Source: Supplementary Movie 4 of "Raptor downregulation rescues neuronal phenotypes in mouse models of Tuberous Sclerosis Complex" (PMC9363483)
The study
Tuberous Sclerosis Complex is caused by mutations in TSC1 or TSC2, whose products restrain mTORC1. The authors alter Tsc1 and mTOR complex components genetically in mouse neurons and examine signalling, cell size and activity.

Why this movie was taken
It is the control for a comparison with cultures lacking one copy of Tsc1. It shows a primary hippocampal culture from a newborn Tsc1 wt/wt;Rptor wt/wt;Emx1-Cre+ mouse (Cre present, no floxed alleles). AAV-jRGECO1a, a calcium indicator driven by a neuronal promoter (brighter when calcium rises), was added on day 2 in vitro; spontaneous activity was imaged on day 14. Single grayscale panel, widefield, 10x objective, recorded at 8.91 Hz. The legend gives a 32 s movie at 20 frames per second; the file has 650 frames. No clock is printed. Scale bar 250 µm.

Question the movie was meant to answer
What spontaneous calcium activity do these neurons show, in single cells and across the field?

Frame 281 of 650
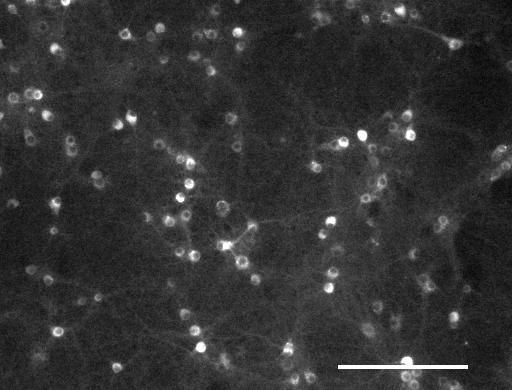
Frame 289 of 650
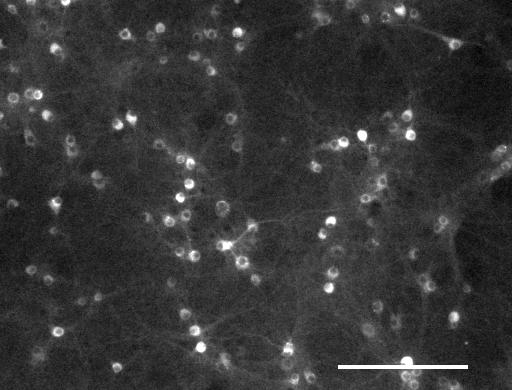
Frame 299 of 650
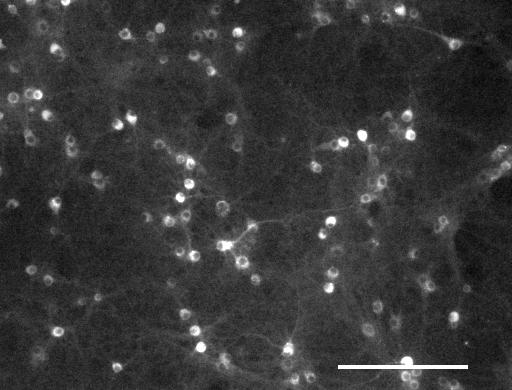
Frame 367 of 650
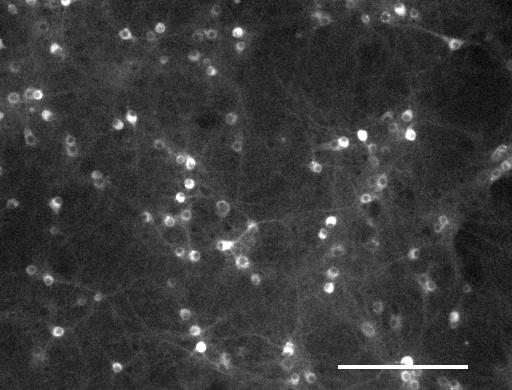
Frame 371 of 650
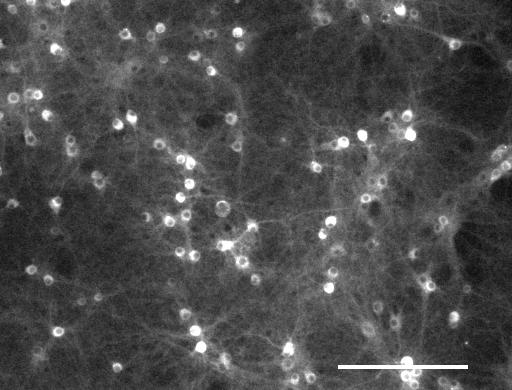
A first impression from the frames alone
A scattered group of neurons fires together while the network rests. Seen: these cells brighten near frame 213, again at 361-367 and again between 525 and 575, while the mesh and most somata stay near rest. The right-hand crescent and its process are visibly brighter at 223, 367 and 556-574 than at 204, 352 and 500. Several of them gain little in most weak mesh-wide events. Membership varies: the lower-left pair's soma and the left crescent do not join every flare. Inference: a subnetwork with shared input or electrical coupling, perhaps interneurons, is only loosely tied to the excitatory network. Cells up to about 0.7 mm apart make direct soma-to-soma coupling less simple than a shared axon. If this is a distinct class, Tsc1 loss could change it without changing burst rate.

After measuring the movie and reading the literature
Some neurons flare together while their network rests
In one control culture, ten of 108 measured neurons lit up together while the rest stayed quiet, nine of them did so again later, and the ten responded weakly to the network-wide flashes; whether they are a distinct cell type or a closed group is untested.

Two things must come first. Nothing in this movie can identify the cell type or the cause, and the test for a closed group came out against it. With members chosen from the first flare only, their correlation in later quiet time is above chance (r 0.19, p=2e-4) but no higher than among other active cells (0.19), and they correlate almost as well with those cells (0.16). Peak co-activity there is not above chance, p=0.97, although the filter used weakens long flares.

What is seen is nevertheless real. Near frame 213, 10 of 108 measurable neurons brighten while the median neuron does not change. They include all four cells the first reader named and lie up to about 0.9 mm apart. At 553-571, 9 of these 10 are active again, with 8 of the other 98, and the overlap holds at five thresholds. Four control windows give 0 of 108. In smaller flares only 4, 3, 3 and 1 of the 10 take part (361, 457, 525, 277). The full group therefore appears in 2 of 6 quiet episodes, and membership is loose, as the reader said. Strict repeated onset pairs are not above chance (p=0.13).

The most distinctive result is weak recruitment. In raw signal, 10, 9 and 10 of the 10 cells fall below the median of 80 brightness-matched cells in the weak events at 61, 295 and 617, and 10 and 9 of 10 do so in the two big bursts. The 617 value is lowered by an earlier flare. Most of the cells still rise in the big bursts, so they are loosely tied to the network, not detached.

The best reading, at about 45%, is a loose minority set with shared drive, probably including interneurons. Small mixed excitatory events are a strong rival (35%): other cells join, and the 361 flare comes just before a burst. Bright processes run from one cell towards two others, but contacts, electrical coupling and any effect of Tsc1 are untested.

No other movie clearly repeats it. The second wild-type does not (p=0.20), the Tsc1-Het is suggestive from six cells, and the two KO-based movies offer no quiet-time onsets.

The paper shows transients outside network events but, in what I opened, does not ask which cells recur. The nearest opened work, PMC10034414, reports synchronous interneurons in hippocampal culture by patch clamp. This is one further case, from one field; staining and blockers would decide.

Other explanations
1. Small excitatory or mixed events below burst threshold, some of them the start of a burst (about 35%). FOR: members correlate almost as well with other active cells (0.16 vs 0.19); 8 extra cells join at 553-571; the field rises 1.2-1.8 counts; the 361 flare comes just before the burst at 367. AGAINST: flares at 213 and 525 lead to no large burst, and members are weaker in mesh-wide events, not stronger.
2. Intrinsically active cells that coincide because they are the busiest (about 12%). FOR: held-out peak co-activity not above chance (p=0.97), repeated onset pairs p=0.13, cell 103 alone at 277. AGAINST: held-out mean r above circular shifts (p=2e-4), onset coincidences (p=0.001), 9/10 recurrence at one time.
3. Cajal-Retzius, immature or rebound-firing cells (about 6%): not testable here.
4. Artefact such as flicker, focus, neuropil subtraction or scattered light (about 2%). AGAINST: 98/108 cells not active at 213, members 0.9 mm apart, raw difference images show them, control windows 0/108.

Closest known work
Nearest: PMC10034414 (opened, passages). Rat hippocampal culture; several interneurons discharge together through mainly glutamatergic drive, aided by gap junctions and spikelets. Same: interneuron synchrony in hippocampal culture. Differs: paired patch clamp, field stimulation, millisecond jitter; no spontaneous calcium group between bursts. Left as new: one imaged field in which 9/10 quiet-time flare cells recur and are weak in mesh-wide events, cell type unknown.
PMC9363483 (source, opened): same movie; counts non-network transients, no recurrence analysis found.
PMC8326976 (opened, passages): more interneurons give fewer participants per network burst. Differs: does not follow a fixed group in the passages read.
PMC12839610 (opened, passages): a GABAergic minority responds first to agonists at 14 DIV. Differs: evoked.
PMC3897672 (opened, passages): SST interneurons synchronise in 4-AP slices. Differs: slice, drug-induced.
Not opened, search openings only: PMC10987725, PMC6214252, PMC4673430.

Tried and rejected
Closed subnetwork: held-out test against it. Exact onset pattern: one repeated pair, p=0.13. Repeat in another wild-type: none. Flicker, focus, bleaching: 98/108 cells not active at 213. Saturation: 11 cells excluded and their rims examined separately; two or three change by a few counts (cells 2 and 10 up to 7), so membership among saturated cells is unsure. Neuropil over-subtraction: raw soma gains are also low. A check shuffle: not decisive, since weak mesh events lay in its quiet frames (obs max 10 there is not used). A check timing-blind test (r 0.23, rho 0.34, Mantel p=4e-4): inflated by slow tails and covers 32 cells, so it supports shared quiet activity in general, not this group. Not members: pair's other soma (67) and cell 81.

